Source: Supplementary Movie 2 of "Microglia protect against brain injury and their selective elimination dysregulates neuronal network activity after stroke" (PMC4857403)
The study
The authors induce focal cerebral ischaemia in anaesthetised adult mice by blocking the middle cerebral artery with a remotely moved filament (60 min, then reperfusion). They use in vivo two-photon imaging of the cerebral cortex and drug-based removal of microglia to ask what microglia do in the injured brain.

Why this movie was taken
It is part of the description of how microglia and neurons behave together in real time. The mouse is a Cx3Cr1 GFP/+ microglia reporter, with microglia present: microglia, cell bodies and processes, are green. Neurons carry the viral calcium indicator RCaMP1, whose signal reports intracellular calcium and is pseudocoloured white to magenta. Single panel, filmed after cerebral ischaemia by galvo scanning, one image every 3 min. The printed clock runs from 00:00 to 42:00 (read as min:s); how its zero relates to the onset of ischaemia is not stated. No scale bar in the frames.

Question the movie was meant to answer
Do microglial processes change over time after ischaemia, and is any change related to the calcium signal of nearby neurons?

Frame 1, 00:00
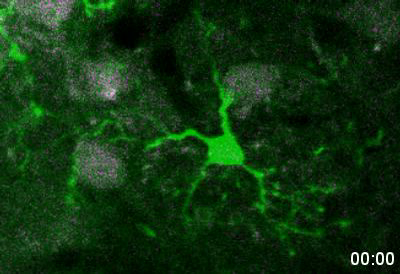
Microglia and neurons share this patch of living mouse cortex, and the movie asks whether ischaemia changes how they interact. In healthy cortex, microglia keep their cell bodies in place while their fine processes continually extend and retract, touching neurons and sensing ATP and ADP, largely through P2Y12 receptors. Neurons hold cytosolic calcium low using ATP-driven pumps and the sodium gradient. Losing blood flow starves those pumps, so neurons can depolarise, release glutamate and overload with calcium; the purines they release could in turn redirect microglial processes.

At this first time point, the central microglia is still ramified: its Cx3Cr1-GFP fills a compact soma, several long primary processes and a finely branched arbor, with no sign of the rounded, amoeboid form. One thick process runs beside a neuronal soma, and thin processes, possibly from neighbouring microglia, border two others, although a single optical plane cannot prove contact. RCaMP1 shows modest, diffuse signal in most neuronal somata, which argues against a strong calcium rise in them now. One neuron has a brighter patch, perhaps locally higher calcium or uneven indicator. The dark, signal-poor gaps are probably vessels. Because the time since occlusion is unknown, this is a starting reference rather than a healthy baseline.

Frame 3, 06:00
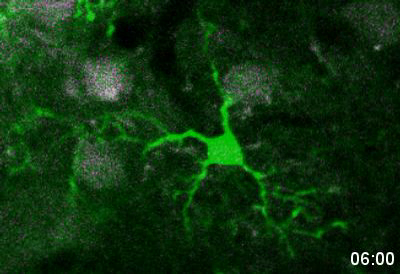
The microglia are still surveying: they remodel their fine branches while their main framework stays put. The central cell keeps its soma and primary processes in place. Its downward process now has a clear side twig, present by 03:00, and the tips of its far arbor have rearranged. Toward the two neurons on the other side, a fine process passing over the lower one at 03:00 has weakened by 06:00, while a strand along that neuron's flank remains and a thin arched branch becomes clearer between the two cells. Such turnover within minutes implies working actin and enough ATP to drive it, but it says little about local fuel supply, because microglia can keep surveying on glutamine when glucose is absent (PMC7096448). Some isolated segments disappeared, but slight focal drift could also hide or reveal thin branches.

RCaMP1 signal has spread more evenly through the upper neuron and is up by nearly a fifth, perhaps a modest calcium rise. The lower neuron's signal falls by about 30%, so the two neighbours are already diverging; lower calcium, bleaching or a small change of plane could each dim it. Microglial processes have not visibly converged on the upper neuron, so nothing yet links their movement to a calcium rise.

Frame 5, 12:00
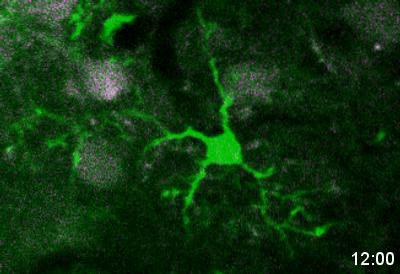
The microglia are now changing where they place their processes, still without moving their cell bodies. In the central cell, a side twig of the downward process has thickened into a blunt end. By 12:00 another branch near the soma has lengthened into a hook, and a far tip has drawn back to a bulb. Bulbous endings form elsewhere when microglial processes follow purines, so a local ATP or ADP signal is possible, but the tips do not share one direction.

The upper of the two neurons has a slightly stronger RCaMP1 signal by 09:00, still present at 12:00, suggesting a sustained modest calcium rise. Small GFP-positive spots now lie along its upper edge, and at 09:00 a thin twig from the arched branch points toward one flank. At the lower neuron, whose signal changed little over these minutes, part of the strand along its flank has become a short, bright patch. Contact may therefore not depend on high calcium.

Beside a probable vessel, a GFP-positive rod seen at 03:00 and 06:00 is gone at 09:00, and a much larger crescent fills that edge by 12:00. It could be a microglial process, a perivascular macrophage or a monocyte, since Cx3Cr1 labels all three; returning to the same edge fits a process that was already nearby.

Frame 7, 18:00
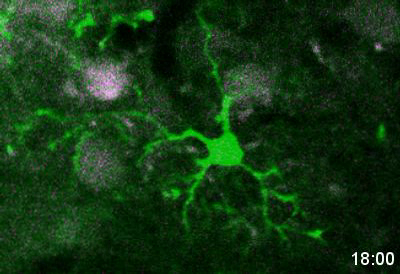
The microglia keep probing both neurons while the upper neuron's calcium keeps rising. Its RCaMP1 signal gains about a quarter between 12:00 and 18:00 across the soma, while the lower neuron's gains less, suggesting calcium entry or release is outpacing clearance in the upper cell. The arched branch between the neurons was already clear near the central cell; its near part changes little, but its outer stretch fills in by 18:00, linking the central cell's side process to distant strands, some of which could belong to a neighbouring microglia. GFP-positive contacts at the upper neuron are brief: the spots on its upper edge are gone by 15:00, when a short segment appears at its near flank, then shrinks by 18:00. At the lower neuron, without a clear calcium rise, the bright patch has become a thin rim along the soma. Local purines could guide both, but high calcium still does not predict contact.

Beside the probable vessel, the crescent spreads into an arch with a bulbous end and a thin tail. This favours a microglial process or perivascular macrophage over a compact monocyte. The central cell also reshapes its far tips and remains ramified.

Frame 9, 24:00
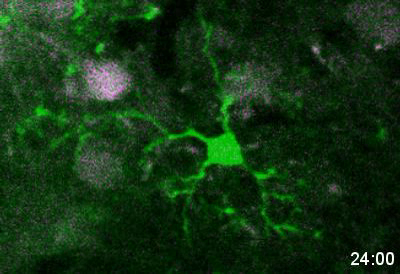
The microglia are redistributing their processes, and some endings now approach the high-calcium neuron. RCaMP1 stays high across the upper soma, so calcium clearance has not restored its earlier level. At 21:00 a thin strand reaches from the arched branch toward its near flank and fine branches fill the space above it; by 24:00 the strand has largely faded and two GFP-positive bulbs lie on the other sides, one close to the neuron's edge and one above it, where the tail of the perivascular arch had ended. Because the calcium rise came first, a purine cue from this neuron is plausible, but these could be transient surveying tips like the earlier spots. At the lower neuron, where calcium has not clearly risen, the GFP rim shortens by about half yet still borders part of the soma.

The arch beside the probable vessel thins and breaks up by 21:00, leaving a straighter strand with a bulbous end. Such rapid remodelling further favours a microglial process. The central cell keeps its soma in place as its downward shaft thins and a side twig joins a previously isolated GFP patch; a far bulb shrinks. Slight focal drift could explain some of this fading, but not gain and loss side by side as easily.

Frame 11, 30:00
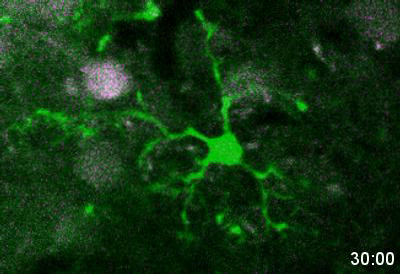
The microglia are again probing the high-calcium neuron, but not settling on it. RCaMP1 remains high and fills its soma evenly, so its calcium load now looks sustained rather than like a brief burst. The GFP-positive bulb at its edge is gone by 27:00, supporting the transient-survey reading, while the one above it becomes a short rod in the same place. By 30:00, a bulb-tipped twig rises from the arched branch toward the near flank, without clear contact; processes had reached toward that flank between 15:00 and 21:00, so this is a return visit. The arched branch itself becomes thicker and brighter. At the lower neuron, the GFP rim still borders the soma at 27:00 and is lost by 30:00, so a long apposition has ended at a neuron without raised calcium.

Bulbous endings also appear elsewhere: at the central cell's upward process, beneath its soma, beyond the neuron beside that process, and below the lower neuron. Purines released across the tissue, or ordinary surveying, therefore fit as well as a cue from one neuron. Meanwhile, the central cell's other downward process loses fine side twigs and its farthest tip, leaving a blunter end. This could be retraction or movement out of the plane; the cell remains ramified.

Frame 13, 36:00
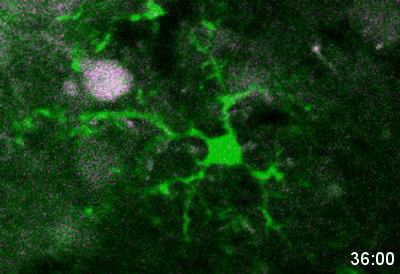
The central microglia is shifting its arbor from some branches to others, and the branch running between the two neurons is among those that gain. This arched branch becomes thick and continuous by 36:00, passing beneath the high-calcium neuron, while its sister branch curling back beside the soma fades. RCaMP1 in that neuron climbs by a further sixth, so its calcium is probably rising again rather than being cleared.

On this neuron's far flank, a GFP-positive spot seen at 33:00 becomes a larger patch against its edge by 36:00, close to where a bulb lay at 24:00, so this is probably a process ending from another microglia coming back to the same site. The bulb-tipped twig on the near flank swells at 33:00 without clear contact, then shrinks. Repeated visits to the same places could reflect purine attraction or a fixed scaffold from which tips keep surveying.

Remodelling is not confined to this neuron. The upward process thins distally and bears short twigs, while its side branch strengthens along the neuron beside it, whose RCaMP1 shows no sustained rise; again, high calcium is not required. The bulbs beneath the soma are gone by 33:00. A small focal shift could contribute, but mixed gains and losses favour real remodelling.

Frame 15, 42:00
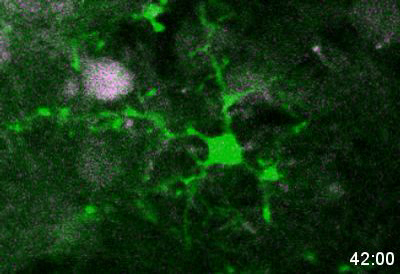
The central microglia ends the sequence still ramified, but it is concentrating its processes into swollen endings and varicosities. Its side branch beneath the high-calcium neuron stretches farther by 39:00, then becomes beaded by 42:00. One swelling lies beside a small RCaMP1-positive spot, probably a neurite, so microglial probing may not be limited to somata. The branched process beside the downward shaft contracts into a blunt knob, and the shaft loses its hooked tip and ends in a bulb, while the upward process regains its length and keeps side twigs. This opposing growth and retraction argues against simple focal drift, although a dark, vessel-like gap near the perivascular process has slowly filled in since the start, so tissue swelling or a slow change of plane probably contributes.

RCaMP1 remains high in the upper neuron without a clear further rise, while the lower neuron dims to about half its starting level. The GFP-positive process on the upper neuron's far flank persists, narrowing into a strand. It outlasts the earlier contacts on this neuron, but not the GFP strand that bordered the lower neuron from 03:00 to 27:00. Sustained calcium may favour longer contact through released purines, yet lasting apposition clearly does not require it, and one such neuron cannot establish cause.

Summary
Microglia survey cortex by extending and retracting actin-driven processes around a stationary soma, while neurons spend ATP to keep cytosolic calcium low. After ischaemia, failing ion transport can raise calcium, and released purines can redirect microglial processes. Here the central microglia stays ramified with its soma in place, but redistributes its arbor. From 00:00 to 12:00 it remodels fine branches and forms blunt or bulbous endings. An arched branch between two neurons, clear near the cell by 06:00, fills in by 18:00, thickens from 24:00 to 36:00 and is beaded by 42:00. Meanwhile the far lower arbor loses about 70% of its in-plane area, ending in a knob and a bulb-tipped shaft, as the GFP area of the upward process about doubles. In the upper of the two neurons RCaMP1 climbs to nearly twice its starting level by 36:00 and then holds, so calcium entry or release probably outpaces clearance. No frame shows all neurons brightening together, as spreading depolarization would, though a short wave could fall between images. The active remodelling implies working actin and some ATP, but microglia can sustain it on glutamine without glucose (PMC7096448), so it does not show that fuel supply is intact.

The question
The movie answers this partly. Microglial processes clearly change: comparing 00:00, 24:00 and 42:00 shows branches gained, lost and swollen around a fixed soma. The link to neuronal calcium is only suggestive. The upper neuron's signal rises by 12:00, before bulbs approach at 24:00 and a longer apposition holds from 33:00 to 42:00, an order that fits attraction to an active or stressed neuron. However, the longest apposition is at the lower neuron, bordered by a GFP strand from 03:00 to 27:00 without a sustained calcium rise, and a side branch strengthens along a third neuron without one from 33:00. The sites visited at the upper neuron are also revisited, as surveying from fixed branches would do. With one high-calcium neuron, one optical plane and no pre-ischaemic baseline, neither ischaemia nor calcium can be shown to cause the remodelling. Anaesthesia is another candidate, since isoflurane alone makes microglia extend processes (PMC7402678); the agent used here is not stated.

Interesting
First, neighbouring neurons diverge: RCaMP1 nearly doubles in the upper one, while the lower one falls by about 30% within 6 min and by about half at 42:00. This could reflect different vulnerability, synaptic input or calcium clearance. I am fairly sure of the divergence, since bleaching cannot raise one cell. I am less sure of its size: the upper soma's outline also widens and a nearby dark gap fills in, so swelling or a slow change of plane may add to it. Volume imaging with a calcium-insensitive reference would test it.

Second, a GFP-positive structure beside a probable vessel changes from short rod (03:00) to crescent (12:00) to bulb-ended strand (24:00) to knobbed body (42:00). It could be a microglial process responding to vascular stress or a perivascular macrophage. The reshaping is clear, the identity uncertain; a vascular dye with P2Y12 and CD206 labelling would separate these.

Third, the central cell trades fine branches for swellings, including one beside a small RCaMP1-positive spot at 42:00. This may be early activation, purine-guided probing or the onset of process damage. Confidence in the change is moderate, in its cause low. P2Y12 blockade, an extracellular ATP sensor and longer z-stack imaging would distinguish them.

